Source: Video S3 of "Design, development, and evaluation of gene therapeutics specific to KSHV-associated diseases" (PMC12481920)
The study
The authors build an AAV8 vector (AAV8-TR2-OriP-TK) in which Kaposi sarcoma herpesvirus (KSHV) terminal repeats and a viral lytic promoter drive an engineered thymidine kinase. The kinase converts the prodrug ganciclovir (GCV) into a DNA synthesis inhibitor. They test the vector in cultured cells and mice.

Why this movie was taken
It belongs to a set of four comparing mock, GCV (5 μM), GCV plus OTX015 (200 nM) and GCV plus SAHA (1 μM); this one should be GCV plus OTX015, a BRD4 inhibitor reported to reactivate KSHV. The cells are KSHV-infected and vector-treated, most likely iSLK/KSHV (human kidney line), though the caption does not name the line. Green is most likely GFP encoded by the KSHV genome, overlaid on a grey transmitted-light image. Single panel, 0.93 x 0.69 mm; scale bar 400 µm. The printed clock runs from 0 to 3 d 18 h, about 3 h per frame.

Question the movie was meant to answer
How do the number, shape and green signal of these cells change over almost four days of this drug combination?

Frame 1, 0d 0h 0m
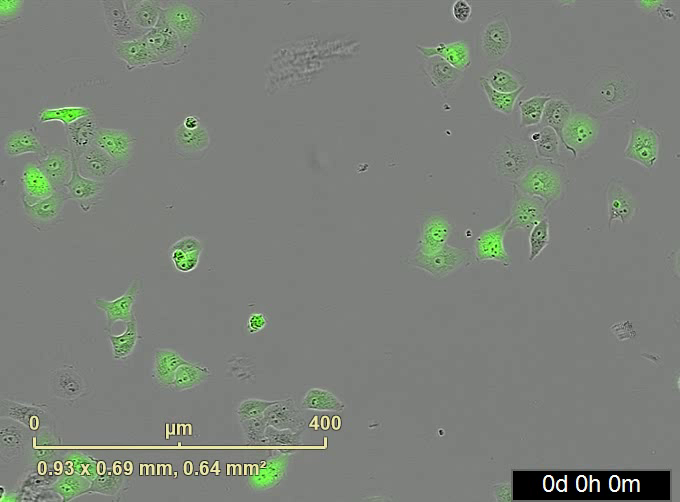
These are adherent epithelial-like cells, probably the human kidney line iSLK, carrying KSHV as a nuclear episome. In latency, the viral protein LANA binds the terminal repeats and tethers the genome to host chromosomes, so the virus is copied and inherited as cells divide. The vector exploits this: its terminal repeats should recruit LANA and boost the kinase gene. The kinase starts ganciclovir phosphorylation, cellular enzymes finish it, and the triphosphate blocks DNA synthesis. Killing should therefore fall mainly on cells that express kinase and replicate DNA. OTX015 displaces BRD4 from acetylated chromatin. In lymphoma cells such inhibitors reactivate KSHV (PMC5287475), so it may loosen latency here and raise kinase expression, but it could also slow proliferation by itself.

At the start the culture is sparse and largely healthy: about 60 cells, most lying flat and well spread, with visible nuclei and nucleoli, in small islands with ample room to grow. Close pairs may be recent sisters. A few compact, granular cells could be dividing, still attaching after plating or dying; one time point cannot tell, but whether they spread will. GFP varies widely between neighbours, perhaps reflecting episome number, promoter activity or cell thickness. If its promoter is constitutive, as in the iSLK-BAC16 line (PMC12152104), GFP marks infection rather than lytic reactivation, and dim cells are not necessarily uninfected.

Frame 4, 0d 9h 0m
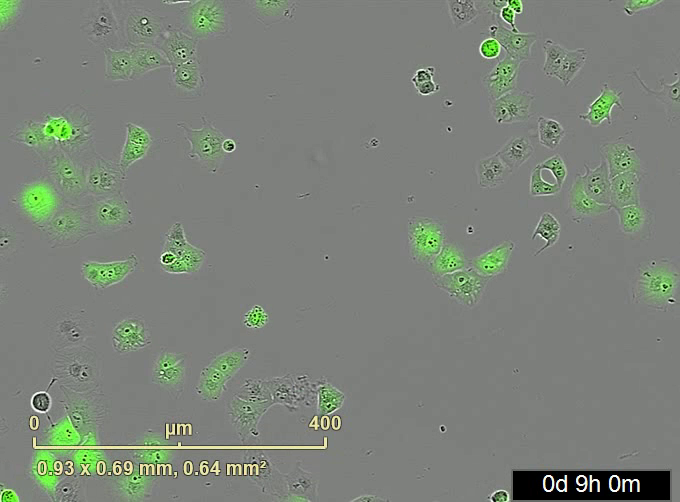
The cells are still cycling, and the drug pair has not yet stopped mitosis. In the loose island opposite the brightest cells, a compact, rounded cell at 3 h is replaced by two flat neighbours at 6 h. In the central group, one bright cell has become two by 3 h, probably a division completed between exposures. A blebbing cluster in the right-hand island at 6 h becomes a spread pair around a gap at 9 h, and one member of a lower pair blebs and then flattens as an elongated cell with two nuclei. Blebbing here therefore probably reflects cortical contraction during cytokinesis and re-spreading. One compact cluster present from the start also recovers by flattening, so compactness alone does not mean death, though a small granular fluorescent cell has not spread.

New round or blebbing cells at 9 h could be dividing or dying. Cells already past S phase at dosing could divide before ganciclovir triphosphate matters, and OTX015, which in leukaemia cells reduces passage from G1 into S phase (PMC4627339), would also spare them. GFP shows no culture-wide rise per cell area; bright rounded cells may partly reflect thickness, so reactivation cannot be inferred.

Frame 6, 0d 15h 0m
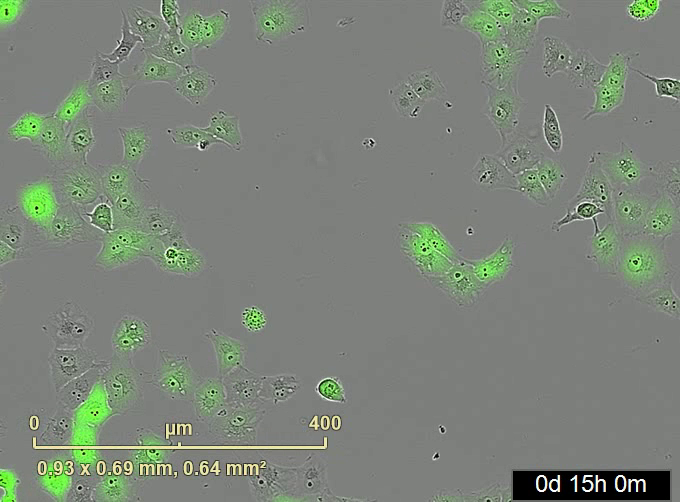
The culture is still expanding: mitoses keep finishing and daughters re-spread within about 3 h. The rounded cell on retraction fibres beside the brightest lower group has become two flat, dim cells by 12 h, and the blebbing pair in the open gap flattens into neighbours. Nearby, a two-nucleus elongated cell resolves into separate cells, probably sisters completing cytokinesis. Islands enlarge and begin to merge.

If drug exposure began near time zero, some of these dividing cells were probably in S phase under ganciclovir. That does not show the kinase is inactive: in other thymidine kinase systems, ganciclovir-treated cells often complete one division and fail in the next S phase. OTX015 has not visibly blocked proliferation either.

The bright cluster above the left island spreads into two dimmer cells, supporting thickness as part of the rounded-cell GFP signal. The small granular cell remains unspread, and a fluorescent cell at an island's edge has stayed compact since 12 h; stalled mitosis, detachment or early death remain possible.

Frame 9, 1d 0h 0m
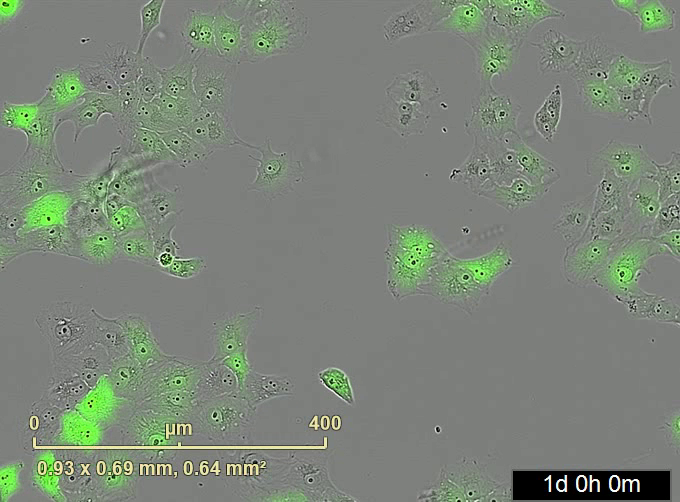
The cells are still passing through mitosis a day into treatment, so neither drug has imposed a culture-wide cell-cycle block: by a hand count there are now roughly 100 attached cells against about 60 at the start. A lower-left cell rounds up at 18 h with its chromosomes in an apparent metaphase plate, tethered by retraction fibres, and two flat daughters replace it by 21 h. A rounded cell in the right-hand island does the same, and a pinched, two-lobed cell in the upper-left island at 21 h has re-spread by 24 h. Spindle assembly and cytokinesis therefore still work; any S-phase damage from ganciclovir would probably show later.

The small granular fluorescent cell proves to be alive: it elongates at 18 h, then apparently joins the neighbouring island and spreads. The compact edge cell also changes shape and remains attached, arguing against early death. One refractile body on the left island's lower margin stays compact throughout and may be dying.

The central bright group enlarges without clear division, but 9 h is too short to infer arrest. GFP covers more of the culture only because cells cover more of it; signal per covered area has not risen.

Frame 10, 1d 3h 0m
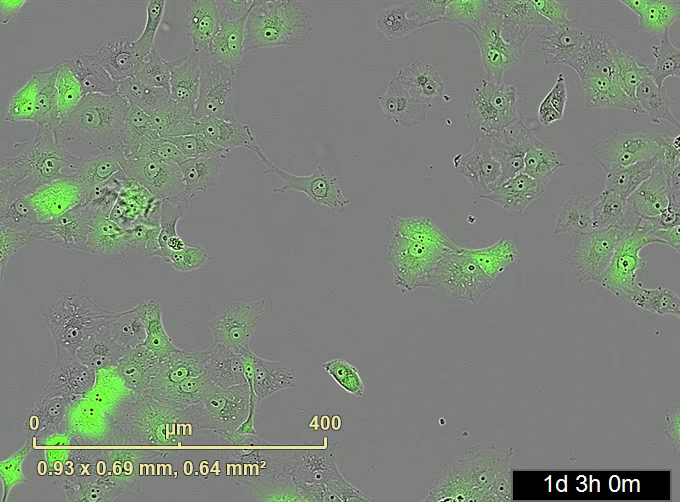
Movement and reshaping dominate this interval, with no clear new completed division. The isolated cell beside the upper-left island polarises and crawls about 60 µm into the gap, still joined to the island by a long, thin tail. This suggests its front advances faster than its rear adhesions release. In the lower island, a fluorescent cell draws out into a narrow strand between its neighbours. Actin-driven motility and adhesion turnover therefore continue under both drugs.

The refractile body on the left island's margin becomes coarsely clumped while the cells beside it stay flat with intact nuclei, which strengthens the case for an isolated death and debris. Above it, out-of-focus loose material lies over a fluorescent cell, so that cell's rough look cannot be read as ruffling, division or death.

Two neighbouring cells in the lower island slide together until their nuclei nearly touch. Each nucleus sat in its own cell 3 to 6 h earlier, so this is overlap in a crowding sheet and not failed cytokinesis. GFP still shows no culture-wide rise per cell area.

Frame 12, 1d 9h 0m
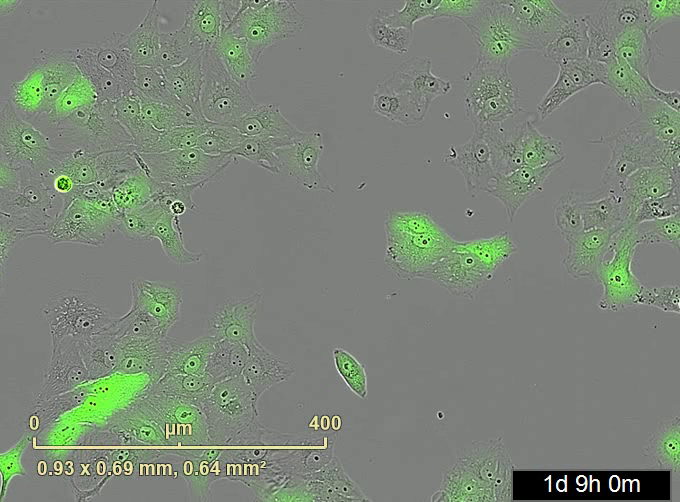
The cells are still closing ranks and remodelling, with no clear mitosis and no wave of death. In the left island the bright, flat fluorescent cell disappears between 1d 6h and 1d 9h, and a small, round, bright-rimmed cell sits beside its old position. Its contents are coarsely clumped, with no plate like the one seen in the dividing cell at 18 h, so early apoptosis is likelier than mitosis, but re-spreading will decide. The loose material beside it has largely drifted off, and the fluorescent cell underneath proves to be flat and coarsely granular, without clear division.

The tailed crawler did not break away: its neighbours extended toward it and its thin tether is gone, so adhesion within the sheet held. The compact, dim cell in the right-hand gap spreads and rejoins its island.

The two overlapping cells of the lower island move apart again, their nuclei lying in areas of different GFP level, as expected for two cells sharing no cytoplasm. The most fluorescent lower cells elongate together without dividing or dying, so high GFP does not yet predict killing.

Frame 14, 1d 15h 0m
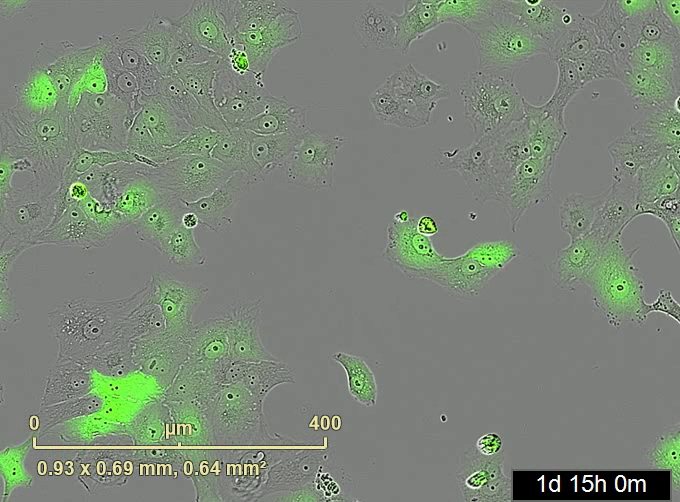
Several cells have now rounded or blebbed at nearly the same time, the first hint of a culture-level shift toward death. One member of the bright central group, flat at 1d 12h, is a refractile ball beside a small fluorescent fragment by 1d 15h. The upper-left island holds a new granular, blebbing cell, the lowest island a coarse cluster of blebs, and the lower-right group two compact fluorescent cells, one already condensed at 1d 12h. Earlier blebbing cells re-spread, so some may still be dividing.

The round cell in the left island is no longer a plausible normal mitosis: it has stayed round with clumped contents for at least 6 h, whereas earlier divisions resolved within about 3 h. Apoptosis, or less likely mitotic arrest, fits better. The delay would suit ganciclovir damage emerging in a later cell cycle, though OTX015 or background death could contribute.

The brightest lower cells only change shape and remain attached, so GFP level alone does not determine which cells round up. Most other cells remain spread.

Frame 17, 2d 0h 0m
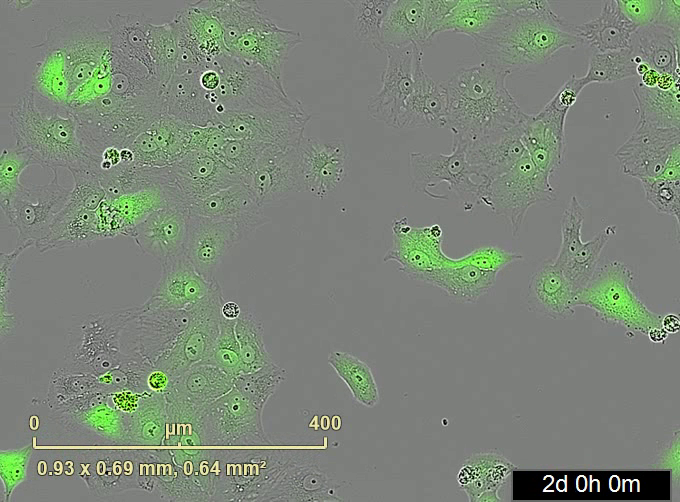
The culture has moved from scattered rounding to clear cell death, most probably apoptosis. The brightest lower cells, still broad and attached at 1d 21h, partly collapse within 3 h into a round body, a cluster of blebs and a fragment, while a flat fluorescent neighbour remains. Such abrupt breakup would fit caspases activating actomyosin contraction after long-accumulating damage. The left island's round cell also fragments instead of re-spreading, and the central ball shrinks to remnants, so neither was dividing. The lower-right pair stays condensed, and new round bodies appear on both sides of the culture.

Scattered timing suits asynchronous cells reaching a lethal replication cycle after ganciclovir incorporation, though OTX015 toxicity cannot be separated here. Dim bodies appear too, so death is not confined to bright cells, and GFP does not report kinase level.

Survivors still migrate, bridging the two left islands by 1d 18h. I see no clear completed division, and a hand count gives about 85 flat, nucleated cells at 1d 21h against roughly 100 at 1d 0h, so divisions no longer replace losses. The remaining cells keep widening, which is how the sheet still gains ground.

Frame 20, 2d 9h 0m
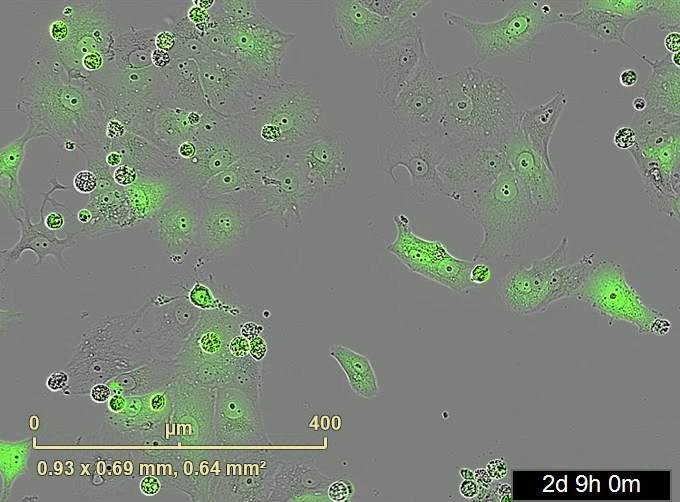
Death is accelerating into a culture-wide wave, and it looks increasingly apoptotic. Round, condensed bodies at least double in nine hours, though one cell can produce several. The bright upper-left pair and the bridge cell below stay flat and nucleated until 2d 6h; by 2d 9h two condensed bodies replace the pair and the bridge cell has shrunk onto beaded retraction fibres, reopening the gap. One bright central cell balls up by 2d 3h and does not re-spread by 2d 9h, which argues against normal mitosis. Damage has probably built up silently before a fast, caspase-driven collapse.

Several of the brightest cells are lost, so GFP and sensitivity may be more linked than I suggested, perhaps through episome load. Yet dim cells round up too, and the bright lower-right cell stays spread.

Many survivors stay flat with intact nuclei, but I see no completed division replacing losses. That fits replication-linked ganciclovir killing, although OTX015's contribution remains inseparable here.

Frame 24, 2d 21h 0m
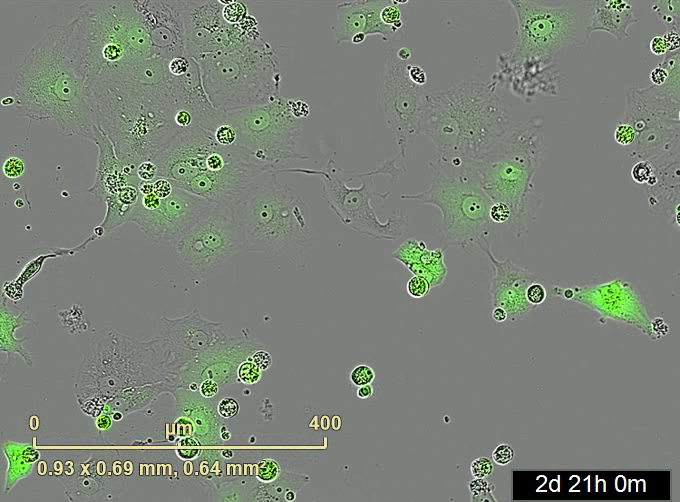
Death is still spreading cell by cell, and the adherent population now visibly thins. Healthy-looking cells still collapse within one 3 h step: the isolated spindle cell in the open gap is flat at 2d 18h and two unequal condensed bodies by 2d 21h, and several flat cells of the lowest island give way to round bodies in that same step. This fits caspase-driven apoptosis, though the new pair could still be a division. The bright central group fails more slowly, narrowing over about 9 h before contracting.

The balled former bridge cell vanishes by 2d 15h, probably detached. Round bodies therefore undercount total deaths, and my earlier doubling was only a rough guide.

Dim cells fail too: one at the left edge retracts into a narrow body on a long tether. Survivors stay broad, with intact nuclei and prominent nucleoli, and one stretches between islands. Without a clear completed division, they probably are arrested or not replicating, but the frames cannot tell whether ganciclovir or OTX015 is responsible.

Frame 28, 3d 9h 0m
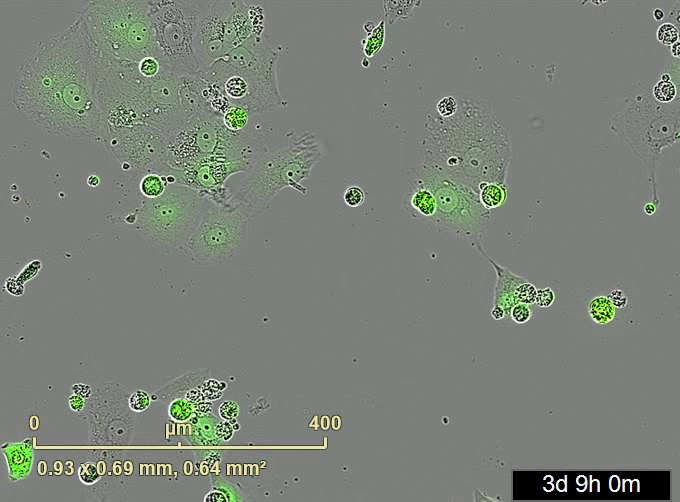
Death is now dismantling the islands, and the right-central cells show its steps. One fluorescent neighbour is flat at 2d 21h, contracts by 3d 3h, breaks into blebs by 3d 6h and is a smooth round body by 3d 9h. That order suits apoptotic blebbing followed by rounding. The body is still as brightly fluorescent as the cell was before, so its membrane probably has not ruptured, which argues against secondary necrosis so far even though no phagocytes clear the remains. The bright lower-right cell instead balls up within 3 h and never re-spreads over the next 9 h, too long for the divisions seen earlier.

The gap pair at 2d 21h was not a division: neither body re-spreads, and both are gone by 3d 6h. The bright central cell did not simply decline; it re-spread with a visible nucleus until 3d 6h, then apparently collapsed, so contraction can be reversible before commitment.

The cell spanning the islands also retracts and rounds up, reopening the gap. Upper-left survivors stay broad and nucleated, but I see no clear division; that suits replication-linked killing sparing non-cycling cells, though OTX015 could also be holding them in arrest.

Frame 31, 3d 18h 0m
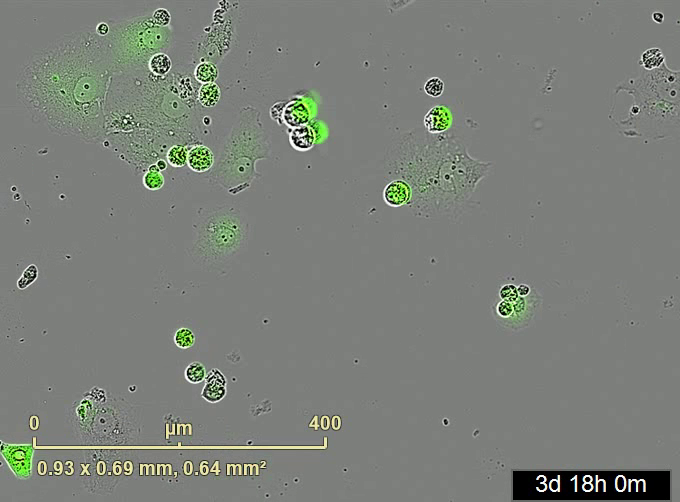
The culture ends with few adherent survivors: about ten attached cells remain in view from about 60 at the start. The fluorescent right-central cell is flat and nucleated at 3d 12h but a ball by 3d 15h, and does not re-spread. An upper-left cell contracts onto retraction fibres before rounding, and a flat neighbour below is gone between 3d 15h and 3d 18h, with a new fluorescent ball near its place. Final collapse still takes only hours, while the damage probably took days.

The bright lower-right ball vanishes by 3d 15h, probably detached. The new central cluster has mismatched GFP and transmitted-light outlines, so these are loose bodies drifting between exposures, not local deaths. Many balls retain GFP, which suggests intact membranes and fits apoptosis better than lytic death.

Some broad, nucleated cells persist, as does the very bright corner cell, so GFP is not a simple predictor of death. With no clear late division, survivors are probably non-cycling or express little kinase. Separating ganciclovir from OTX015 needs cultures given each drug alone.

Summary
These cells are probably iSLK cells carrying KSHV episomes. LANA should support the vector's kinase gene, whose product starts ganciclovir's conversion into a DNA synthesis blocker. OTX015 may raise kinase expression or slow proliferation by itself.

Through 1d 0h the cells kept dividing: rounded cells became flat daughters within about 3 h, and a hand count rises from about 60 to about 100. From 1d 3h I see no clear division, and flat cells number about 85 by 1d 21h, yet they kept migrating and widening. Several rounded or blebbed together by 1d 15h, and clear death followed by 2d 0h. Round bodies doubled from about 15 at 2d 0h to about 30 at 2d 9h. The islands were dismantled by 3d 9h, leaving about ten attached cells at 3d 18h.

Individual cells often collapsed within 3 h after looking healthy for days, probably by apoptosis. The lag fits replication damage accumulating before commitment to death, with asynchronous cell cycles spreading the deaths over time. Ganciclovir incorporation is a likely cause, but the movie measures neither kinase nor DNA synthesis.

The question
The cells first multiply, then stop dividing and enlarge, then round up, fragment and detach. Covered area goes from about 22% at 0d 0h to 47% at 1d 0h, peaks near 57% around 2d 0h and falls to 27% at 3d 18h. Total GFP about doubles by 1d 21h, but this follows covered area: GFP per covered area stays nearly flat until about 2d 6h and falls by about a third by the end. So GFP shows no sign of reactivation, and if its promoter is constitutive it would not report it.

The sister movies, identified by file order, help. The presumed mock culture grows almost to confluence. The ganciclovir-only culture also halts its expansion and sheds round bodies, but still covers about 59% at 3d 18h. The SAHA culture starts sparser, brightens by about 40% per covered area in the first day, and then thins. Vector plus ganciclovir may therefore be enough to stop growth, while the collapse seen here goes with adding OTX015. OTX015 could do that by raising kinase or by its own toxicity. An OTX015-only culture and vector-free controls are missing, each condition is one field, and the treatment assignment is inferred.

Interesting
1. Late survivors are very large: the broadest upper-left cell at 3d 18h spans over 100 µm, against roughly 50 µm for many starting cells, and the clearest late nuclei are about 35 µm across against under 20 µm. Broad cells also fill the ganciclovir-only culture, so OTX015 is not required. This could mean growth without division, from S/G2 arrest, endoreplication or senescence; freed space may add spreading. I am confident of the size, not the cause. DNA content, EdU and senescence staining would test it.

2. Dim cells die alongside bright ones. In other thymidine kinase systems, a gap-junction bystander effect sensitises neighbours (PMC3701623). That is possible here, but the isolated spindle cell also apparently died, so contact is not required. My confidence is low; mix tagged kinase-negative cells with vector-treated ones, with and without a gap-junction blocker.

3. Many round bodies keep GFP for hours, suggesting membranes stay sealed after collapse; one followed through blebbing lost no brightness over 6 h. I am moderately sure. Annexin V, a caspase-3/7 reporter and propidium iodide, imaged more often than every 3 h, would separate apoptosis from lytic death.

